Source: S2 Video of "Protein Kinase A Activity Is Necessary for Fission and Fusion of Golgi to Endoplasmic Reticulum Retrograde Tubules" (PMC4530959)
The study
The authors ask whether protein kinase A (PKA) activity regulates the retrograde transport of Golgi proteins to the endoplasmic reticulum (ER). They use brefeldin A (BFA), a fungal metabolite known to make Golgi proteins redistribute towards the ER, with or without PKA inhibitors, in fixed and living cultured cells.

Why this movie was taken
It follows one Golgi protein live during combined treatment. A living NRK cell (rat kidney fibroblast line) transiently expresses GFP-GRASP55, a medial-Golgi matrix protein tagged with GFP; bright signal in this single greyscale panel shows where that protein is. Small peripheral puncta are described in the paper as ER exit sites. The cell is held at 37°C and treated with 5 µg/ml BFA together with 100 µM myr-PKI-A, a cell-permeable peptide inhibitor of PKA. Fluorescence microscopy, 60x objective. The printed clock gives time since the start of treatment in minutes:seconds, from 00:40 to 51:00, over 303 frames (about 10 s apart, calculated from the clock). Scale bar 5 µm.

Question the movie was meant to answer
How do the distribution and shape of GFP-GRASP55-labelled structures behave over time when BFA is given together with a PKA inhibitor?

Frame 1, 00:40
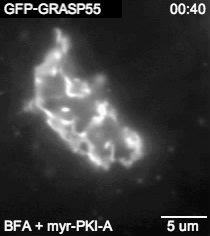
The Golgi of this NRK cell is still an intact ribbon: GFP-GRASP55 marks a continuous, looping network of bright strands and paler sheets, about 15 µm long, gathered in one region of the cell. The brighter segments are probably stacks seen edge-on or overlapping, and the thinner ones the bridges joining them. GRASP55 is no lumenal cargo. It sits on the cytosolic face of medial cisternae, held by its myristoyl anchor and golgin partners, and in other work it helps stack and link them. A few faint puncta lie away from the ribbon, likely the ER exit sites the paper describes, so a little GRASP55 is there already.

Normally the Golgi keeps its identity by balancing ER export against COPI-dependent recycling. BFA blocks the exchange factors that activate Arf1, so COPI coats fall off; in untreated-PKA cells, Golgi membranes then typically extend tubules that fuse with the ER within minutes, while matrix proteins tend to end up near exit sites. Myr-PKI-A should block PKA's catalytic subunit, testing whether that collapse needs its activity.

At 40 seconds, I see no obvious long tubules leaving the ribbon; the short projections at its edges could be ordinary Golgi extensions. Coat loss may have begun, but GRASP55 cannot report it directly.

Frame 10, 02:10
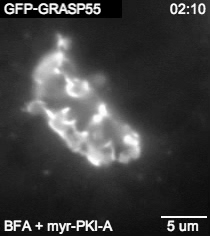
The Golgi ribbon keeps its overall layout for these 90 seconds but remodels locally. One irregular loop on its inner side rounds into a ring, most clearly from 01:40 onward, a small bright element elongates, and the side projection bends into an arch. Some of this is the restlessness of any living Golgi, whose membranes are pulled by motors and reshaped by fusion and fission. The rounding could also be an early effect of losing COPI, which in other cells leaves membranes within about a minute of BFA, but GRASP55 cannot separate these causes.

GRASP55 remains concentrated on the ribbon, with no sustained long tubule leaving it and no clear build-up at peripheral puncta, which come and go as focus drifts. The fine strand crossing the ribbon's interior also sharpens and fades with focus, so it is probably a pre-existing bridge. Two minutes is too early to credit PKA inhibition, since BFA alone often has a lag before Golgi collapse.

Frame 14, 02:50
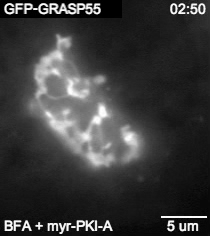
The Golgi ribbon is still one connected domain, but its membranes are rearranging locally rather than emptying into the ER. The ring described earlier loses its even outline: its outer side dims from 02:20 and becomes uneven, leaving a bright C-shaped segment, so the rounding was transient and is weak evidence for a BFA effect. The broad sheet at one end now looks knobbly and perforated, and the two bright elements in the middle are joined to the ribbon by a clearer strand. Cisternae that lose COPI could perforate and thin in this way, but ordinary Golgi remodelling could look the same.

A slow focus shift limits this reading, because the fine bridges sharpen while the outer edge and the side arch blur. The curved strand closing the large gap therefore probably existed already. GRASP55 shows no outward-growing tubule and no gain at peripheral puncta, so redistribution has not visibly begun.

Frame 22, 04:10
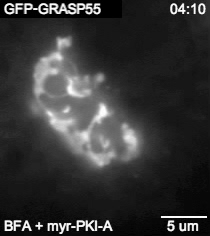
The Golgi ribbon is still holding GRASP55 four minutes into treatment, and its membranes are smoothing locally rather than dispersing. The two bright beads in the middle of the ribbon draw together by about 03:20, and by 04:10 they form one tapered element running into a smooth, curved strand. The inner strand beside it is lost as a continuous line, leaving a more open loop with a short V-shaped remnant. Neighbouring cisternae may be fusing or sliding together under motor pull and membrane tension. Coat loss could favour this, but so could ordinary remodelling.

Focus jumps at 03:30 and then drifts back, so the sharp parallel strands that appear along the ribbon's outer side are probably existing membranes at another depth. The round gap and its fine bridge return by 04:10, so that bridge did not break.

GRASP55 shows no sustained outward tubule, and the peripheral puncta thin out, from six or seven visible at once before 02:40 to about three, though focus could hide some. In the paper's BFA-only cell (S1 Video) a GRASP55 tubule is already out at 02:40 and many by 04:20, so this cell is beginning to look slow, with cell-to-cell variation still possible.

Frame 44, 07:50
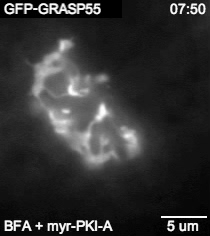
The Golgi ribbon now sends out its first fine outward tubule, but GRASP55 is otherwise still held on the ribbon nearly eight minutes into treatment. A hair-thin process, about 1 µm long, projects from the outer edge of the upper sheet. It is first visible at about 05:50 and still there at 07:50, so it outlasts the brief projections seen earlier. Membrane without COPI is prone to being drawn into tubules by kinesin along microtubules, so this could be an early BFA response. One short tubule that reaches no visible target could equally be ordinary Golgi activity.

Within the ribbon, the bridge below the round gap goes from a smooth arc to a kinked strand by 06:00, as if tension on it had changed. The sheet along the outer side resolves into parallel bands by 06:40, perhaps cisternae separating or tilting, though focus contributes. The tapered central element and its strand persist.

The peripheral puncta are nearly all gone by about 05:20, where six or seven were visible at the start. GRASP55 may have left the exit sites, or the puncta may have left the focal plane. In the BFA-only cell (S1 Video), GRASP55 is by this time spread along a web of long tubules; one short tubule here fits slowed redistribution, compared between single cells.

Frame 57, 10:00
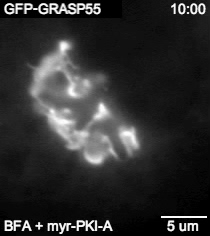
The Golgi ribbon still holds GRASP55 at ten minutes, and its cisternae are rearranging in place rather than collapsing into the ER. The parallel bands on its outer side gradually close up into one oblique, bright mass by 09:40, as though separated cisternae were sliding together or tilting. The fine outward tubule persists and shifts its angle but does not clearly lengthen, so it is not behaving like the growing tubules through which BFA usually empties Golgi membrane into the ER.

Between 09:40 and 10:00 the lower loop becomes a rounded, hazy cup, the neighbouring element resolves into two legs, and the bridge below the round gap disappears. So many simultaneous changes suggest a focus shift, and that bridge has vanished and returned before, so I would not call it broken. A diagonal strand, already faint at 09:40, sharpens too.

Peripheral puncta stay sparse even now that the focus resembles the depth at which several were seen at 02:10, so GRASP55 probably did decline there. In the paper's BFA-only cell (S1 Video) the GRASP55-bright Golgi shrinks and breaks up between 07:30 and 09:25. A slow matrix protein is therefore a weaker explanation for the ribbon surviving here, and slowing by PKA inhibition a better one, although each condition is a single cell.

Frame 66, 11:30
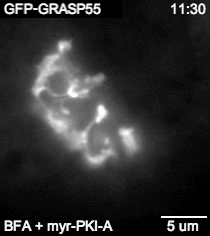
The Golgi ribbon still retains GRASP55 at 11:30, and its membranes continue to remodel in place. The bridge below the round gap is back by 10:20, so its loss at 10:00 was indeed a focus effect, as were probably the hazy cup and the two-legged element, which now read as an open loop and a single block.

Two changes develop more gradually. The central triangular element loses its side corner and compacts into a bright, elongated bead, still tethered by its smooth strand; tension along that strand or local membrane coalescence could do this. A second fine strand emerges beneath the bridge from about 11:00, perhaps a thin tubule drawn between neighbouring cisternae, though it could be existing membrane entering focus.

The outward tubule fades by 10:40, so it either retracted or left the focal plane, without visibly draining GRASP55 from the ribbon. Peripheral puncta gain no clear signal. Persistence now outlasts the nine minutes in which GRASP55 dispersed in the paper's BFA-only cell (S1 Video), which favours PKA inhibition slowing redistribution over a lag inherent to this matrix protein, though cells vary.

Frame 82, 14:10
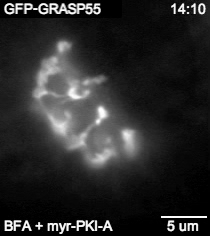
The Golgi ribbon still holds most of its GRASP55 at about 14 minutes, but its membranes are becoming more knobbly and constricted. The compact central element narrows at its base from about 13:20, and by 14:10 a small bead sits there, still attached to the tethering strand. Tension on the strand, or a thin membrane tube breaking into pearls, could do this; no fission is visible. The upper sheet's outline turns lumpy, and the neighbouring bright element curls into a hook while the arm beside it becomes beaded.

The isolated spot inside the large gap becomes continuous with the lower outer sheet by 14:10, forming a cup, perhaps by fusion or by tilting into focus. The second fine strand recurs from 12:00 onward, favouring a real membrane strand, though it fades toward the end.

Loss of COPI could favour beading, but GRASP55 shows neither sustained outward tubules nor gain at peripheral puncta. Retention is still compatible with PKA inhibition slowing redistribution, not proof of it.

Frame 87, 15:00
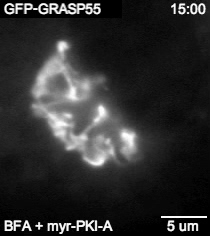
The Golgi ribbon still holds GRASP55 at 15 minutes, while thin membrane strands move between its parts. At 14:30 a straight strand, about 2 µm long, appears below the two bridges at the outer edge. By 14:40 it seems to meet the second fine strand, linking the outer edge to the hooked element. The neighbouring membranes stay in similar focus, so this is probably real movement: a tubule drawn along a microtubule, or a strand swinging over. It runs within the ribbon, not out toward the ER.

At 15:00 the ribbon changes almost everywhere within ten seconds: the upper bridge vanishes, a diagonal strand sharpens, and the lower outer sheet resolves into short bands. As at 10:00, this is mostly a new focal depth, revealing how layered the ribbon is. The spot that seemed to fuse into a cup separates again by 14:50, so fusion now looks less likely. The small bead blends back into its tether, showing no fission.

Peripheral puncta show no clear GRASP55 gain, so redistribution remains unseen.

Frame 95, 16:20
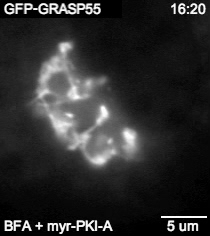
The Golgi ribbon again puts out a fine tubule, while GRASP55 otherwise stays on its membranes at 16:20. A faint process, roughly 1-2 µm long, leaves the outer edge where the internal strands converge. It is clear from 15:40 and still present at 16:20, without steady lengthening. Motor pull on membrane lacking COPI could produce it, but so could normal Golgi activity; no ER contact can be seen, and the ribbon is not draining into it.

Beside its base, the long slit between two strands shortens into a small round hole by 16:10, as if the strands were zippering or sliding together. The upper sheet becomes more mottled, perhaps through perforation, while the bands of the lower outer sheet blur into one mass, partly with focus. The bright spot in the large gap now stands apart as a short rod, further weakening the earlier fusion reading.

The central element keeps its tether, and peripheral puncta show no clear GRASP55 gain. Retention therefore continues, with its cause still unresolved.

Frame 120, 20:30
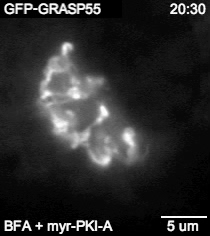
The Golgi ribbon still holds GRASP55 past 20 minutes, but it begins to throw out brief tubules from the base of its lower loop. At 20:10 a straight process about 2.5 µm long stands there for a single frame and is gone ten seconds later; at 20:30 a faint curved process appears beside the neighbouring block. Short-lived probing like this would fit motors pulling membrane out and losing grip, though leaving the focal plane is possible too.

The earlier outward tubule shortens to a stub by about 17:40 and is gone by 20:30, without visibly draining the ribbon. At its base the small round hole flattens, and two nearly parallel bridges span the ribbon again by 19:50, so the earlier zippering was reversible. The knob at the ribbon's tip thins into a hook and the lower loop narrows. Membrane tension or motor pull could do this, with or without COPI loss. The bands that sharpen at 17:40 again reflect focus.

Peripheral puncta show no clear GRASP55 gain. The paper's BFA-only cell (S1 Video) lost its GRASP55-bright Golgi within about nine minutes, so retention to twenty fits PKA inhibition well, although an unusually slow cell cannot be excluded.

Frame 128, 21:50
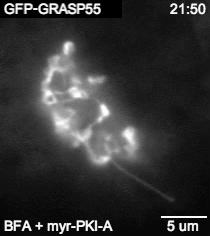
The Golgi ribbon now sends out its first long tubule, so its membrane can still be pulled outward with myr-PKI-A present. The tubule rises from the base of the lower loop, where a brief process stood at 20:10, and it starts hesitantly: about 3 µm at 20:40, back to about 1.5 µm at 20:50. It then grows steadily at about 0.3 µm/s to roughly 11 µm by 21:20, a speed and straightness that suggest kinesin pulling along a microtubule after earlier attempts slipped. Its outer end curves at 21:30, and it shortens to about 7-8 µm by 21:50, probably by recoil after the motors lost grip, though the dim tip could have left focus. Loss of COPI favours such tubules, but untreated Golgi can also make them.

GRASP55 enters the tubule only dimly, and the ribbon does not drain into it. ER fusion cannot be seen, and peripheral puncta show no clear gain, so one tubule has not triggered collapse. The BFA-only cell (S1 Video) made many such tubules within minutes and then lost its Golgi.

The faint process beside the separate block was gone by 20:40, so it did not develop into a tubule. A fine arc now joins the central element to the bridge region, perhaps a new connection or an existing one brought into focus.

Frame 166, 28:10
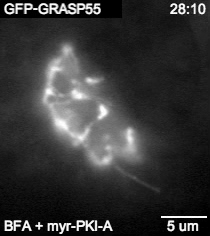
The Golgi ribbon keeps its GRASP55 at 28 minutes even though the long tubule has been out for more than six. The tubule's resting length falls slowly, from about 7-8 to 5-6 µm, with its tip creeping back at roughly 0.3 µm/min, far slower than it grew. The retreat is not continuous: at 26:10 the end bends, by 26:20 the tubule shoots out to about 8 µm, and ten seconds later it is back near 6 µm. Motors therefore still seem able to engage at the tip, against a membrane tension that pulls it home. From about 25:30 a small GRASP55 bead sits 2-3 µm along the tubule and drifts slightly inward, possibly a membrane swelling. In other work, BFA tubulation is followed by fusion of the Golgi with the ER (PMC4213061); this tubule shows no such drainage. Its base is faint at 28:10, but focus could account for that.

Within the ribbon, the lower outer sheet tightens into a smooth V-shaped band as its inner fold fades into haze, while the knob at the tip broadens into a peak. Cisternae flattening or tilting could do this, partly aided by focus. The fine arc toward the central element recurs at 27:10, favouring a real connection.

Peripheral puncta still gain no clear GRASP55. The BFA-only cell (S1 Video) had dispersed by about nine minutes, so such long retention is more consistent with PKA inhibition.

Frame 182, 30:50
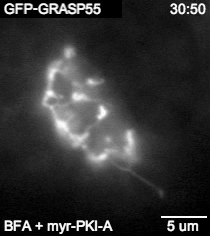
The Golgi ribbon still retains GRASP55 at about 31 minutes, and its long tubule stops retreating as material moves out along it. The small bead partway along the tubule drifts outward from about 28:20, covering more than 1 µm by 29:30, and probably runs on into the tip, which turns bright at 29:40-29:50. The tip bead is thus more likely a delivered membrane swelling than GRASP55 gathering there from scratch. The tip itself moves slightly outward at the same time, to roughly 6-6.5 µm, so motors may be re-engaging. The tubule kinks at 30:20 and its end hooks briefly at 30:50. It can again be traced to near the lower loop, so the faint base at 28:10 was not a lasting break. Contact of the tip with an exit site is possible but unproven, and the ribbon shows no abrupt drainage.

Within the ribbon, the side strand of the tip fades by 29:30, leaving a rounded knob joined only by haze. The upper bridge shortens to a stub, and the lower loop flattens into a shallow cup with an arm toward the neighbouring block. Thin links may be retracting or breaking as membrane gathers into denser elements, though similar bridges have returned before.

Peripheral puncta show no clear gain, so the ribbon may be loosening without visible redistribution toward exit sites.

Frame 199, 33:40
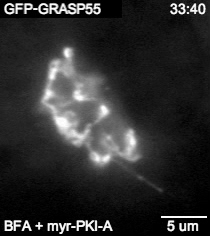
The Golgi ribbon still holds GRASP55 at nearly 34 minutes, and several links look continuous again, which weakens my earlier suggestion that it was loosening. From 32:20 the bridge runs clearly from the outer edge to the inner bright element, the tip knob regains a stalk, and a strand joins the lower loop to the neighbouring block. Much of this sharpens together, so the links were probably out of focus rather than broken.

The long tubule loses its hook and pulls straight at nearly the same length, as if under tension along a microtubule. Its bead leaves the tip: the tip is bright at 31:40, but ten seconds later the bead lies more than 1 µm back along the tubule while the dimmed end stays in place. It then creeps about 1 µm further toward the ribbon. The bead therefore seems to travel along a fixed tubule, like a membrane swelling sliding on tension or carried by a motor; this inward movement is not delivery to the ER.

The bright rod near the tip gives way to a broad haze by 32:40, together with the sharpening elsewhere, so it probably left focus rather than dispersed. A faint spot appears beside it, but one punctum is no general gain at exit sites.

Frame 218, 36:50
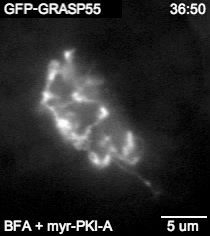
The Golgi ribbon still holds GRASP55 at nearly 37 minutes, with its overall network intact, while thin membrane processes become more active around it. The bead on the long tubule reverses: it holds position until about 34:40, then creeps roughly 1 µm outward by 36:50. The slow inward drift noted earlier was therefore not a committed retreat. Motors pulling in opposite directions, or a membrane swelling sliding as tension changes, could explain this. Between 36:20 and 36:50 the end of the tubule beyond the bead bends sharply and becomes fuzzy, perhaps because it slackened or lost a microtubule attachment. No fusion with the ER or surge of GRASP55 out of the ribbon accompanies it.

Beside the lower loop, the block narrows into a slim rod, and a thin strand grows from its upper end at 34:40 and by about 35:10 bows around its outer side toward its foot. This looks like a new tubule curving back, or a thin cisternal rim seen edge-on. A second faint process starts to rise from the hazy element near the tip at about 36:30. Tubule formation thus continues with myr-PKI-A present.

The tip knob grows a short side spur, and peripheral puncta show no clear gain.

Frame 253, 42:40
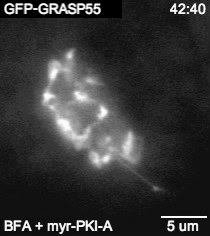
The Golgi ribbon still holds GRASP55 at nearly 43 minutes, while its long tubule redirects, grows and then settles into a taut state instead of delivering its contents. From 37:00 the segment beyond the bead swings to a new direction and by 37:10 extends at least 2.5 µm at a sharp angle to the rest, probably pulled along a different microtubule. It withdraws by 37:50, leaving the bead as the tip, about 1.5 µm farther out than at 36:50. The bright tip then stays roughly 6 µm from the ribbon for five minutes, as if anchored to a microtubule or another membrane. An exit site is possible, but no drainage follows.

A second tubule grows from the hazy element near the ribbon's tip to nearly 3 µm by 38:20, shortens after 39:20 and is gone by about 42:30. The curved strand beside the rod persists. Tubules therefore keep forming with PKA presumably inhibited, and either retract or linger.

The small hole below the bright node at the outer edge becomes less enclosed after 40:30, while the bridge's outer end fades. The haze near the tip condenses into a short bright element, though focus may contribute.

Diffuse signal around the ribbon stays in the same proportion to the ribbon as earlier, so GRASP55 is not visibly released, and peripheral puncta show no clear gain.

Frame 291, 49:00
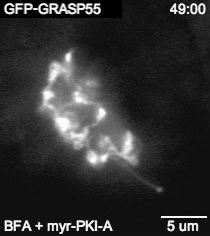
The Golgi ribbon still retains GRASP55 at 49 minutes, with its links intact and its long tubule held in place rather than draining it. The GRASP55-bright tip stays about 5.5-6 µm from the ribbon throughout. For most of this time a faint, short process points outward beyond the bead, perhaps the tubule probing for a track or a target; it is lost by about 49:00, which leaves the end rounded. Between 48:00 and 49:00 the tubule also changes from straight to gently bowed. Tension may have relaxed, perhaps as motors or a tip attachment let go, but the tubule has not clearly retracted and no ER fusion is visible. The thin tubule near the ribbon's tip shows again faintly at 48:50, so this region can extend membrane repeatedly.

Near the long tubule's base, a strand joining the inner spot to the foot of the rod is faint by 44:50 and bold from 48:00. The lower outer sheet turns knobbly, and the link to the central bright element sharpens. Membrane could be constricting and being pulled, but the simultaneous sharpening implies that focus contributes.

Diffuse GRASP55 signal does not rise relative to the ribbon, and peripheral puncta show no clear gain. Prolonged retention fits PKA inhibition, though this cell alone cannot establish the cause.

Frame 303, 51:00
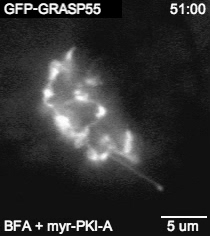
The Golgi ribbon ends the movie at 51 minutes still holding most of its GRASP55, with its long tubule neither draining nor retracting. The tubule pulls nearly straight again while its tip stays in almost the same place, and the bead there tapers slightly. That suggests the bow at 49:00 was brief slack rather than a lost tip attachment. Motors or an anchor probably still hold the tip, but no ER fusion is visible. The thin tubule near the ribbon's tip is out again at 50:10, about 2 µm long and faint, and is hard to see ten seconds later.

Within the ribbon, the tip knob keeps the tapered spike it already had, slightly longer from 49:40, as if membrane were still being pulled. The two lobes of the lower cup join more evenly by 50:00, while the strand to the foot of the rod fades and the lower outer sheet smooths, partly with focus.

Peripheral puncta show no clear gain. GRASP55 structures therefore remodelled without collapsing throughout, whereas the paper's BFA-only cell (S1 Video) lost its GRASP55-bright Golgi by 09:25. This supports PKA activity being needed for BFA-induced redistribution, though two single cells, with no readout of PKA or Arf1, do not prove it.

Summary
The Golgi ribbon keeps its shape by balancing ER export against COPI-dependent recycling. BFA blocks Arf1 activation, and in other work this strips COPI and lets Golgi membrane tubulate and fuse with the ER (PMC4213061). GRASP55 reports a matrix protein on the cytosolic face of medial cisternae, so COPI loss itself is not visible here. In this cell, treated with BFA plus myr-PKI-A, the ribbon starts as connected strands and sheets (00:40) and remodels without dispersing. Cisternae shift and bridges come and go, though focus causes some of these changes. Faint peripheral puncta are nearly gone by about 05:20. Short tubules appear around 05:50 and 15:40 and then disappear. A long tubule emerges after a brief attempt at 20:10, slips back at 20:50, then grows at about 0.3 µm/s to about 11 µm at 21:20, probably pulled by kinesin. It shortens to roughly 6 µm by 28:10, with a brief burst to about 8 µm at 26:20, and its end swings and regrows at 37:10. A second thin tubule rises near the ribbon's tip from 36:30 and again late in the movie. By 51:00 the ribbon has gathered into brighter nodes joined by thin links, but still holds most of the GRASP55 signal.

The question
Under combined treatment, GRASP55 stays mainly on a connected, juxtaposed set of Golgi membranes for 51 minutes. These membranes change from sheets and loops toward nodes and links, with a few thin tubules, one long-lived. Comparing 00:40, 10:00, 16:20, 33:40 and 51:00 shows retention; 20:40-21:20 and 36:50-37:50 show that tubule extension remains possible. No collapse into the ER, no gain at peripheral puncta and no sustained rise of diffuse signal relative to the ribbon are seen. In the paper's BFA-only cell (S1 Video) the same protein runs into a web of tubules by 04:20 and its bright Golgi is largely gone by 09:25, so the contrast is strong. The H-89 movie (S5 Video) also shows retained Golgi elements and a persistent tubule. This supports PKA inhibition protecting the Golgi, but these are single cells, with no proof here that BFA was active or PKA blocked. Focus drift, bleaching and display rescaling also limit measurement.

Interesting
1. The long tubule persists for about 30 minutes without drainage. PKA inhibition might block a step after tubule formation, such as tethering to the ER, fusion or scission. Companion movies agree: several tubules linger with BFA plus myr-PKI-A (S3 Video), and the paper describes one being cut on H-89 withdrawal (S9 Video). I am confident of the persistence, but not of which step is blocked. An ER marker, a Golgi enzyme, and photobleaching to check continuity would test it.

2. A GRASP55 bead travels along the tubule: outward to the tip by 29:50, probably the same bead back toward the ribbon from 31:50, and outward again after 34:40, until the end swings and withdraws at 37:00-37:50. Opposing motors or changing tension could explain this, with good confidence in the movement. Imaging microtubules, or acutely inhibiting kinesin or dynein, would separate these.

3. Faint peripheral puncta, six or seven visible at once early on, are nearly gone by about 05:20 and do not return, although they persist in the BFA-only cell to 09:25. GRASP55 may leave exit sites, or fail to reach them, when PKA is inhibited. Confidence is low to moderate because focus and bleaching could hide dim puncta; z-stacks with a Sec31 marker and each drug alone would test this.

